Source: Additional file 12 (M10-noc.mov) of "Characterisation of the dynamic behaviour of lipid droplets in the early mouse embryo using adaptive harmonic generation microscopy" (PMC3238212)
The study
The authors build a laser scanning harmonic generation microscope with adaptive optics, image living early mouse embryos without labels, and study their lipid droplets, including in embryos cultured with cytoskeletal inhibitors.

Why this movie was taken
It is part of the inhibitor experiments. One live mouse embryo (CD1 x CD1), at the morula stage at the start, is cultured in 5 µg/ml nocodazole, which interferes with microtubule polymerisation. Single panel: white on black is third harmonic generation (THG) signal, a label-free contrast the authors use to show lipid droplets. The movie opens with a text card, not data. Images are 10 min apart; a clock is printed at bottom right and reads 11h:20m in the last frame. The card calls the view a projection, but the caption says optical section; which is right is unsure. The printed scale bar is 50 µm (the caption says 20 µm).

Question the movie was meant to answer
What do the lipid droplets and the embryo as a whole do over several hours in the presence of nocodazole?

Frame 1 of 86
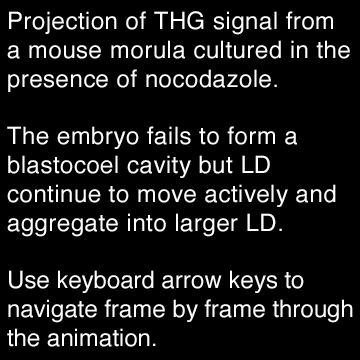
The system is a mouse morula, a ball of roughly 8 to 32 blastomeres inside the zona pellucida. In normal development its cells compact through E-cadherin contacts, and the outer ones polarise into trophectoderm, seal their tight junctions and pump sodium and water inward. Fluid then collects between the cells as the blastocoel. Each blastomere also carries lipid droplets, triglyceride and sterol ester cores under a phospholipid monolayer, which serve as an energy and membrane-lipid store. Their lipid–water boundary generates strong THG, so the droplets need no dye.

In many other cells, dynein and kinesin carry droplets along microtubules. Nocodazole binds tubulin and blocks its polymerisation, so it should remove those tracks, and also the spindle, which would stall dividing cells in mitosis. The experiment therefore asks whether droplets still move and merge without microtubules, perhaps by actin-driven cytoplasmic stirring or diffusion, and whether the embryo can still cavitate, which probably needs vesicle delivery to polarised membranes.

No embryo is visible yet: this frame is a text card, so its starting state can't be judged. The card states the authors' conclusions, no blastocoel but active droplets that aggregate into larger ones, which the coming frames must support.

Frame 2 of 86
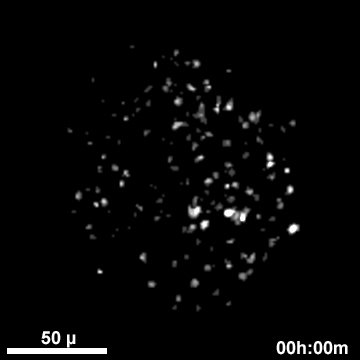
The morula starts with its lipid store split into roughly a hundred or more separate droplets and small clusters, spread across a roughly round embryo. This is the baseline for any later merging. A few bright, irregular groups already sit near the middle, so some clustering predates the recording. Because THG rises steeply with droplet size, the bright spots are probably larger droplets or tight packs of small ones, which this image can't separate.

Blastomere borders and nuclei give no visible signal, so compaction and mitotic arrest can't be judged directly. Droplets are sparser and fainter on one side, but no large, sharply bounded droplet-free space suggests a blastocoel. Droplets at different depths could overlap and hide a small one if this is a projection. By the printed bar the droplet field spans about 115–130 µm, whereas the untreated morula filmed in the same study spans about 65–75 µm. The 50 µm bar therefore probably inflates lengths nearly twofold, and 20 µm would make the embryo too small. Distances by the printed bar are best read as relative. A single time point says nothing yet about movement or nocodazole's effect.

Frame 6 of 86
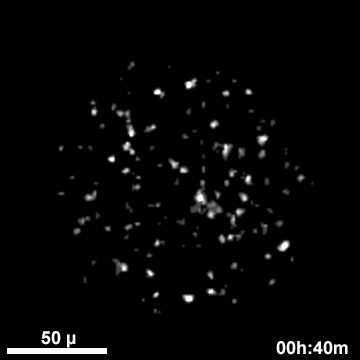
The embryo turns as a whole in its first 20 minutes, so most early droplet displacement is passive carriage. Droplets around the centre keep enough of their pattern to show a clockwise turn of roughly 8° by 00h:10m and a further 16° or so by 00h:20m. A conspicuous droplet near the embryo's edge rides about 25 µm around the rim by the printed bar, while another bright one is carried to nearly its former place. The turn then stops: from 00h:20m to 00h:40m the pattern shifts by only a few micrometres. The embryo may have been settling or rolling after being placed for imaging, or its cell mass may have turned inside the zona; this signal can't distinguish them.

With the embryo nearly still, its droplets keep rearranging locally. A group near the middle becomes visible at 00h:20m and changes shape to 00h:40m, as expected for a loose cluster rather than one fused droplet. If nocodazole has stripped the tracks, shifting blastomeres or cytoplasmic flow could move droplets, with diffusion adding little for large ones. Actin may not be essential either, because the authors report that droplets keep moving in an embryo given cytochalasin. Visible droplets thin out midway and then recover, so that dip isn't fusion. The earlier sparse side now holds bright droplets, probably because it was carried round, and no cavity has appeared.

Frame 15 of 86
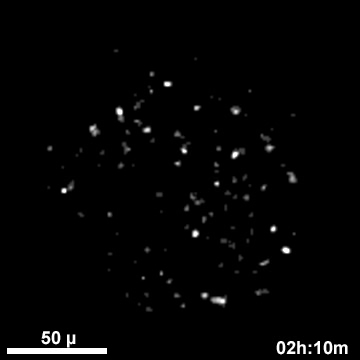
The embryo's droplets keep rearranging without microtubules, if the drug has worked, but their clustering so far looks reversible rather than a step to lasting fusion. The group near the middle tightens by 00h:50m, loosens and tightens again by 01h:30m, then breaks into faint fragments by 01h:50m. It is a compact, bright pair at 02h:00m and only scattered faint spots ten minutes later. Separate droplets that jostle together and apart would behave this way, but a return and loss this quick also fits a group crossing the focal plane.

Many small droplets also fade across the embryo between 01h:30m and 01h:40m, come back almost completely by 02h:00m and fade again by 02h:10m. Lipolysis or fusion couldn't be undone so fast, and the surviving bright droplets don't grow to match. Fluctuating THG detection or focus is the likelier cause, so a single dim image says little about lipid loss.

The embryo barely turns over this interval, with small swings that cancel out, and it keeps its overall extent. The local changes are therefore not produced by sustained rotation. The sparse area beside its centre has no sharp border, so there is no clear blastocoel.

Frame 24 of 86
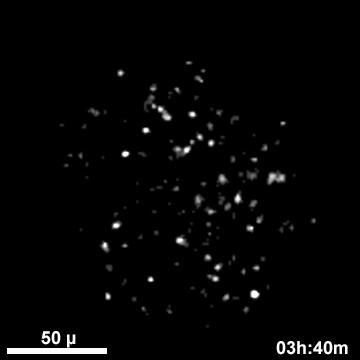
The embryo turns as a unit again, in the same clockwise sense as at the start, so much of its droplets' displacement is passive. From about 02h:40m, the whole droplet pattern rotates by roughly 2–4° per image, about 15–17° by 03h:40m, while the mass also drifts by several micrometres. On the flank where drift adds to the turn, edge droplets shift by 20–25° around the centre. A persistent inner droplet moves less far, as rotation predicts. The whole embryo may be rolling, or its cell mass turning inside the zona; this signal can't distinguish them.

Local rearrangement continues on top. Two bright edge droplets appear by 02h:20m, close into one compact signal by 02h:50m, then form a broader, dimmer, lobed group. That suggests reversible clustering more than completed fusion, though tilt or focus could alter its outline. Many small droplets reappear around 02h:40m and thin sharply at 03h:20m before returning in part, further evidence that such fading isn't mass fusion. No clear blastocoel has opened.

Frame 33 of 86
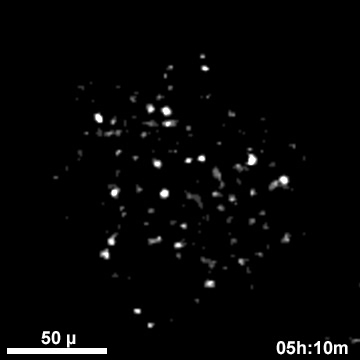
The embryo's collective turning has largely paused, while its droplets keep rearranging locally. From 03h:50m, landmark signals on separate edges of the embryo mostly stay within about 10 µm by the printed bar, too little for continued rotation. Local mixing therefore doesn't depend on the embryo rolling. Blastomere shape changes or cytoplasmic flow could drive it, although neither is visible. Actomyosin is one possible motor, but the authors report that droplets also keep moving under cytochalasin, and leftover microtubules remain possible.

Aggregation is still reversible. The lobed edge group closes into a compact bright signal by 03h:50m, resolves into neighbouring parts by 04h:40m, and ends as a bright spot with a dimmer tail. Another group gathers away from the centre around 04h:40m, then loosens into separate spots by 05h:10m. Fused droplets would rarely split again, so these look like contacting droplets or overlap in depth. Several round, bright inner droplets now stand out, but brightness changes too much between images to prove coarsening. A sparse central gap at 04h:30m is occupied by 05h:10m, so it wasn't a lasting blastocoel.

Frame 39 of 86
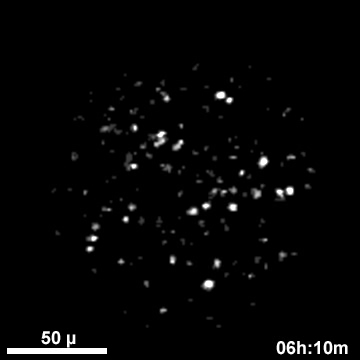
The embryo swings slightly rather than staying still, and its lipid store is still being mixed locally. Between 05h:10m and 05h:30m the whole droplet pattern turns clockwise by about 6°, carrying droplets on opposite edges some 5–7 µm by the printed bar. It is nearly steady until 05h:50m and turns partly back by 06h:10m, so those landmarks end close to where they began.

Meanwhile, a trio of bright droplets ends some 12–17 µm further inward. Its early sideways shift is partly carriage by the swing. Most of its inward travel comes after 05h:40m, when the embryo isn't turning that way, and the droplets change arrangement as they go. Such joint but uneven movement suggests cytoplasmic flow, a shifting blastomere or local tilt, rather than independent diffusion; this signal shows none of these directly.

Contact still doesn't clearly lead to fusion. The trio's members pack close together yet remain distinguishable, and the lobed edge group separates into two bright parts by 06h:10m. Two round inner droplets fade by 06h:00m without an evident larger product; axial movement or altered THG detection is likelier than their rapid consumption. The wider thinning partly recovers, and small droplets dot the central gap again, giving no evidence of a persistent blastocoel.

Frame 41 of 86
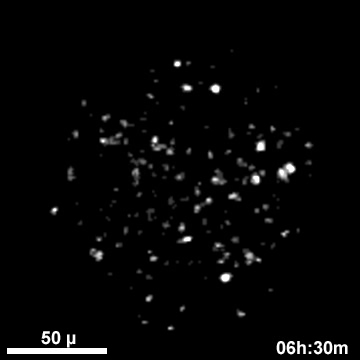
The embryo is now turning steadily as a unit in the opposite, anticlockwise sense from its turn between 02h:40m and 03h:40m. The slight swing back seen just before has grown into a sustained turn. Droplets near its edge move the same way around the centre, by roughly 5–11° in 20 minutes. Inner droplets follow over shorter distances, as rotation predicts, so most of this displacement is passive carriage. The motion is shared between both 10-minute steps rather than a single jump. A change of direction argues against one fixed rotary drive, but rolling in the dish and turning of the cell mass inside the zona both remain possible.

Within the rotating frame, two pairs behave differently. One edge pair blurs together at 06h:20m but shows two touching bodies again by 06h:30m: contact without fusion. Another becomes one elongated signal and then one round one, a candidate for fusion, although a partner leaving the focal plane or moving to a nearby spot would look alike. Small droplets thin at 06h:20m and return, so they were not consumed. No clear blastocoel has opened.

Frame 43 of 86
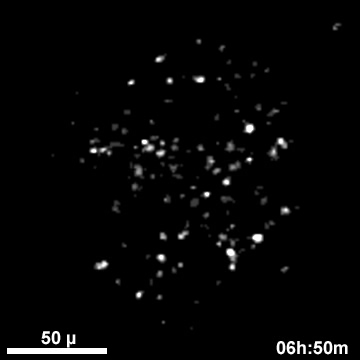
The embryo keeps turning as a unit, so much of its droplets' movement is still passive carriage. Droplets on well-separated edges travel the same way around the centre, by about 6–14° in 20 minutes, spread over both steps. What drives this is not visible. If nocodazole has worked, either the turning doesn't need microtubules, or the embryo is simply rolling in the dish.

Within that rotation, the droplets split and gather. The touching edge pair draws slightly apart and dims, again showing contact without fusion. Nearby, a lobed group tightens into a bright body with a short tail, then into one compact, nearly round signal by 06h:50m. That makes it a candidate for aggregation or fusion, but similar groups have loosened before, and rotation could line its members up in depth.

A large bright droplet near the edge is lost at 06h:40m and can't be matched securely afterwards, probably having left focus. Droplets thin on one flank, but without a sharp border, so this isn't clear evidence of a blastocoel.

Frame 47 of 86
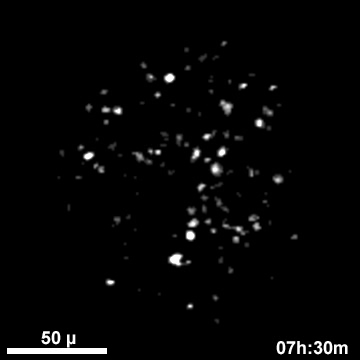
The embryo keeps turning as a unit. Droplets along one broad stretch of its edge move the same way around the centre at every step, by roughly 15–20° in 40 minutes. Those on the opposite edge turn only about 9°, so the mass probably also drifts, tilts or deforms.

Within this motion, the droplets both loosen and gather. The compact signal proposed as a fusion at 06h:50m dims from 07h:10m and is a broad, lobed group by 07h:30m, which weakens that reading: it was more likely a reversible cluster, unless tilt or focus changed its outline.

A stronger candidate forms elsewhere. Where only faint spots lay at 07h:00m, an elongated bright body appears by 07h:10m and becomes a larger, notched one, about 6–7 µm across by the printed bar. Its persistence over three images suggests aggregation, but the notch leaves fusion unproven, and droplets rising into focus could contribute. One flank is now sparse, but without a closed border that would indicate a blastocoel.

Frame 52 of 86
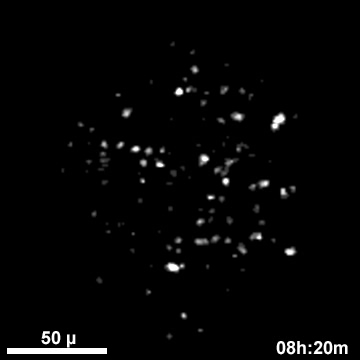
The embryo's long anticlockwise turn fades out by about 07h:40m and gives way to a small swing the other way. From 07h:30m to 07h:50m droplets all drift together by about 3 µm on the printed bar. By 08h:10m those near the upper, right and lower edges have moved in one clockwise sense, by about 4–6°, with some sideways drift. Most landmarks still stay within about 10 µm, so local gathering and separating can be judged.

The clearest aggregation is at the edge: a bright droplet joins dimmer neighbours by 07h:50m, becomes a large lobed body by 08h:00m and looks like a single droplet at 08h:10m, but two touching bodies are resolved again by 08h:20m. The larger aggregate proposed earlier persists, yet it shrinks at 08h:10m and a small companion shows beside it, which weakens a reading of complete fusion. Droplets probably stick or are pressed together by movements of the cytoplasm or blastomeres, and coalesce slowly, if at all; changing focus could also split or merge their signals.

The same flank stays sparse but keeps scattered faint droplets and has no closed border, so a blastocoel remains unsupported.

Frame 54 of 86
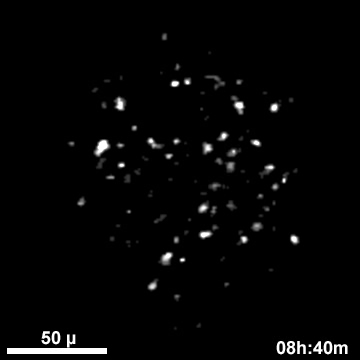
The embryo shifts as a whole without resuming its turn. Edge droplets on opposite flanks and those near the middle mostly move the same way, by about 4–7 µm on the printed bar, mostly faster in the second 10 minutes. That is drift of the embryo or stage, not intracellular transport.

Within that drift, droplets still gather and part. On one flank, two bright touching bodies appear by 08h:30m where only dimmer droplets lay, and form one lobed body about 8 µm long by 08h:40m. The neighbouring row thins as they appear, so local clustering is plausible, but droplets rising into focus could look the same.

The edge pair resolved at 08h:20m is now one compact signal, smaller than before. A fusion product should conserve the pair's volume, so a member probably left focus. The lowest large aggregate and its small companion blur together, then separate further, again contact without lasting fusion. The sparse flank still has no blastocoel-like border.

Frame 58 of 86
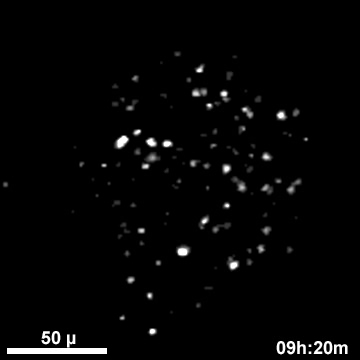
The embryo has begun moving as a unit again, with turning combined with drift. Between 08h:40m and 08h:50m its landmark droplets stay within a few micrometres. Those on opposite flanks then travel in the same rotational sense while the mass shifts bodily, about 5–14 µm by the printed bar, fastest in the last 10 minutes. Lines joining them rotate unequally, by roughly 3–15°, so the embryo probably also tilts or deforms. Most of this is passive carriage.

The lobed aggregate formed by 08h:40m has persisted through that motion, longer than many earlier clusters. It remains elongated rather than rounding up, which suggests stable adhesion more than completed fusion. Nearby, a lobed inner group becomes two separate bodies.

The best fusion candidate lies low in the embryo: two bright droplets at 09h:10m are replaced by one larger body, roughly the size expected from merging them. Overlap or a focus change could mimic this, so it must persist. No bordered blastocoel appears.

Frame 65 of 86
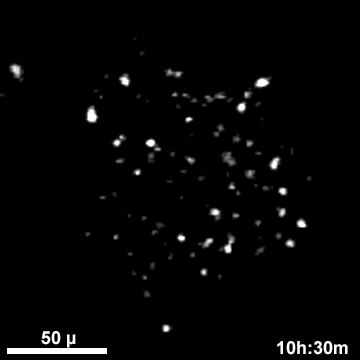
The embryo reverses its turning once more. Its clockwise turn continues by about 5° to 09h:40m and stops by 09h:50m; from 10h:00m the whole pattern turns anticlockwise by about 3° per image, some 10–12° by 10h:30m, with drift making single droplets travel less or further. A signal well outside the embryo, perhaps debris or a fragment, stays within a few micrometres, so the embryo is turning relative to its surroundings rather than the stage shifting. It has changed direction before, and such back-and-forth motion looks more like passive rolling or slow wobble than a steady directional drive, although the cause isn't visible.

The best fusion candidate fails: the body seen low in the embryo at 09h:20m resolves into two by 09h:30m and stays two until 09h:50m. Elsewhere, an edge body about 7 µm long lasts from 10h:10m to 10h:30m, and another on the opposite flank lengthens from about 6 to 7–8 µm by 10h:30m. These fit aggregation, but focus change or tilt could also produce them. Sparse regions still lack a closed border that would suggest a blastocoel.

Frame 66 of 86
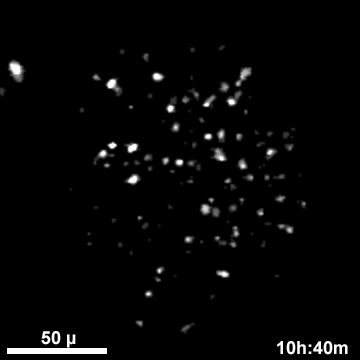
The embryo turns as a unit, so most droplet travel here is passive carriage. Within 10 minutes, droplets on all sides circle the centre the same way, about 8–10 µm by the printed bar at the upper and lower edges and about 5 µm near the middle, equivalent to roughly 7–9°. The signal outside the embryo stays put, so stage drift isn't the cause. The embryo probably also tilts: many inner droplets reappear on one side while others dim.

That tilt weakens the recent aggregation candidates. At the place expected for the 7 µm edge body there is only a dimmer, narrower, irregular one, as if a cluster were loosening or moving out of focus. The longer body on the opposite flank has no clear counterpart where the turn should have carried it, and no equally large product lies nearby, so it probably left focus. Two inner pairs separate further. In contrast, a dim pair at the upper edge becomes one bright compact body, a possible fusion, although alignment in depth would look the same. The sparse flank still shows no blastocoel-like border.

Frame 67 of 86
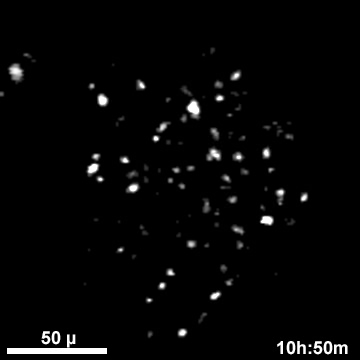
The embryo keeps turning in the same sense, so most droplet travel is still passive carriage. Upper-edge droplets and those on the sparse side's upper half circle the centre by about 7–10 µm on the printed bar, roughly 9–10°. Droplets on the opposite flank move only about 3–4 µm, so drift, tilt or deformation probably adds to the rotation. The signal outside the embryo barely moves.

Within that motion, an elongated inner droplet group gives way, at about its expected position, to a much brighter body roughly 6 by 8 µm. Some faint neighbours are no longer distinct, so aggregation is plausible. The simultaneous dimming of other inner droplets also fits tilt bringing a larger droplet into focus, and its irregular outline doesn't show completed fusion.

The compact upper-edge body from 10h:40m, if matched correctly, is now smaller, with a dim shoulder, which weakens that fusion reading. A neighbouring droplet loses its dim tail and looks rounder, another unproven merger. The sparse lower flank still has no closed, blastocoel-like border.

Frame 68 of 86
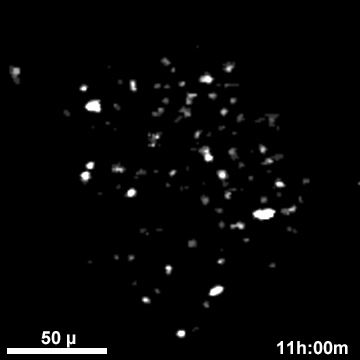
The embryo still turns as a unit, but more slowly and with sideways drift. Upper and flank droplets circle the centre in one sense by about 3–7 µm on the printed bar, while the lowest barely move. Lines joining landmarks rotate only about 2–5°. The signal outside stays put, so this isn't stage drift.

The 6 by 8 µm inner body doesn't persist: only dim fragments lie near its expected place. That weakens the fusion reading, since a fused droplet should stay whole, and it fits a cluster loosening or a droplet leaving focus.

Clustering elsewhere may have progressed. A droplet on the opposite flank becomes an elongated body about 11 µm long, and an upper-flank one broadens to about 8 µm. Neither is round, so contact between droplets is likelier than completed fusion, although ragged, streaked outlines suggest movement during scanning may have stretched them. Many dim droplets appear in the upper half, probably through tilt. The sparse lower flank still has no blastocoel-like border.

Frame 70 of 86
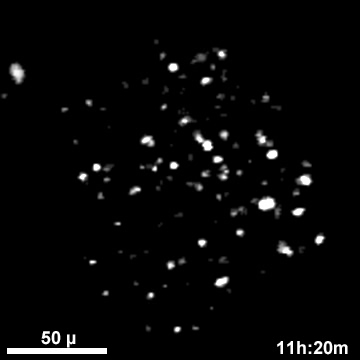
The embryo turns slowly by about 3–4° and drifts, so most droplet travel is still passive carriage: its upper part and lower right-hand droplets shift about 5–7 µm by the printed bar, while opposite-flank landmarks barely move.

The 11 µm elongated body persists for 20 minutes but becomes rounder, about 9 by 5 µm at 11h:10m and 9 by 6–7 µm at 11h:20m. Surface tension would round coalescing droplets this way. However, its first outline was probably stretched by movement during the scan, because other droplets were elongated too. Its area first falls and then rises as the whole image brightens, so conserved volume can't be shown. It is a large aggregate, not a demonstrated fusion. The 8 µm upper-flank body instead shrinks and dims, with no obvious product, so it probably left focus. Several bodies brighten on the opposite flank, but the signal outside the embryo brightens about threefold, which points to altered focus or detection as well as tilt.

By 11h:20m the droplets remain mobile and cluster, and fewer separate ones are distinguishable than in the first hours, but fusion of any one pair is unproven. No blastocoel-like border is visible. An untreated embryo in the same study, filmed from the compacted morula, had a sharply bounded cavity by 08h:00m, so a delay or block fits nocodazole, although starting stages may differ.

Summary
Blastomeres store neutral lipid in droplets whose surfaces generate THG. In many other cells, motors carry droplets along microtubules, which nocodazole should remove.

This morula began with roughly a hundred or more scattered droplets and clusters, which kept changing neighbours and brightness. Much travel was passive, because the embryo turned as a unit, back and forth: clockwise by about 24° in the first 20 minutes and 15–17° at 02h:40m–03h:40m, anticlockwise by about 30° at about 06h:10m–07h:30m, clockwise again by about 13° at 08h:50m–09h:50m, then anticlockwise by about 33° to 11h:20m. Smaller swings came between. Local rearrangement continued when turning paused, as at 03h:50m–05h:10m. Its motor isn't visible, and actin is not clearly required, because the authors report that droplets also keep moving under cytochalasin.

Individual clusters mostly loosened, or were lost to tilt or focus. An aggregate formed by 08h:40m persisted without rounding, while the fusion candidate of 09h:20m resolved into two droplets. Yet the population shifted: in images of similar total brightness, separate signals fell by about a fifth between the first three hours and 09h:00m–11h:10m, while their typical area rose by about 12%. No bordered cavity appeared. The clock runs on to 14h:00m, still without one.

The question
The movie answers this partly. Droplets remain mobile and cluster throughout, including while the embryo is nearly still (frames 25–33). Reversible aggregation is well supported. Fewer, larger signals support net coarsening, as the authors' card says, but no single fusion is proven: the 06h:50m candidate loosens by frame 47, the low candidate in frame 58 separates in frame 59, and the large body of frames 68–70 was measured amid scan streaking and brightening. Gradual loss of small droplets from focus could also lower the count. In the untreated embryo of the same study the count fell further, by about half within 8–10 hours, so coarsening may be slower here, although the movies' displays differ.

That untreated embryo had sharply bounded cavities by 08h:00m. None is evident here by 14h:00m, agreeing with the card, although starting stages may differ and a small cavity could be hidden by overlap. Nocodazole-treated embryos in the same study have few, condensed chromosome masses, which the authors read as metaphase arrest, so the drug was active under these conditions. Too few cells, poor trafficking or both could prevent cavitation; this movie can't separate them.

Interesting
1. The embryo turns in bouts and reverses several times. An outside signal stays nearly still during the late anticlockwise turn, so stage movement is unlikely then. Reversals favour passive rolling or wobble over a steady drive. I am fairly sure of the turning, unsure of its cause. Brightfield imaging of the zona, immobilisation and actomyosin inhibition could separate rolling from movement inside the zona.

2. Touching droplets often part again, as the edge pair does at 06h:20m–06h:30m. In an untreated embryo the authors describe aggregates whose droplets jostle while the aggregate moves as one unit for over 7 hours, so contact without fusion may be normal. Surface coats may resist coalescence, or overlap in depth may mimic contact. Confidence is moderate. Fast three-dimensional imaging with a lipid dye could measure contact and volume, and perturbing coat proteins such as perilipins could test the barrier.

3. Three bright droplets end 12–17 µm further inward by the printed bar at 05h:10m–06h:10m, mostly after 05h:40m, while droplets at other edges swing by only 5–7 µm and return. They may share one moving blastomere, cytoplasmic flow or local tilt. Confidence is low to moderate, because ten-minute gaps make matching uncertain. Membrane and actin labels with faster volumes would distinguish these. The printed bar makes this embryo nearly twice as wide as the untreated one, so true distances are probably about half these values.

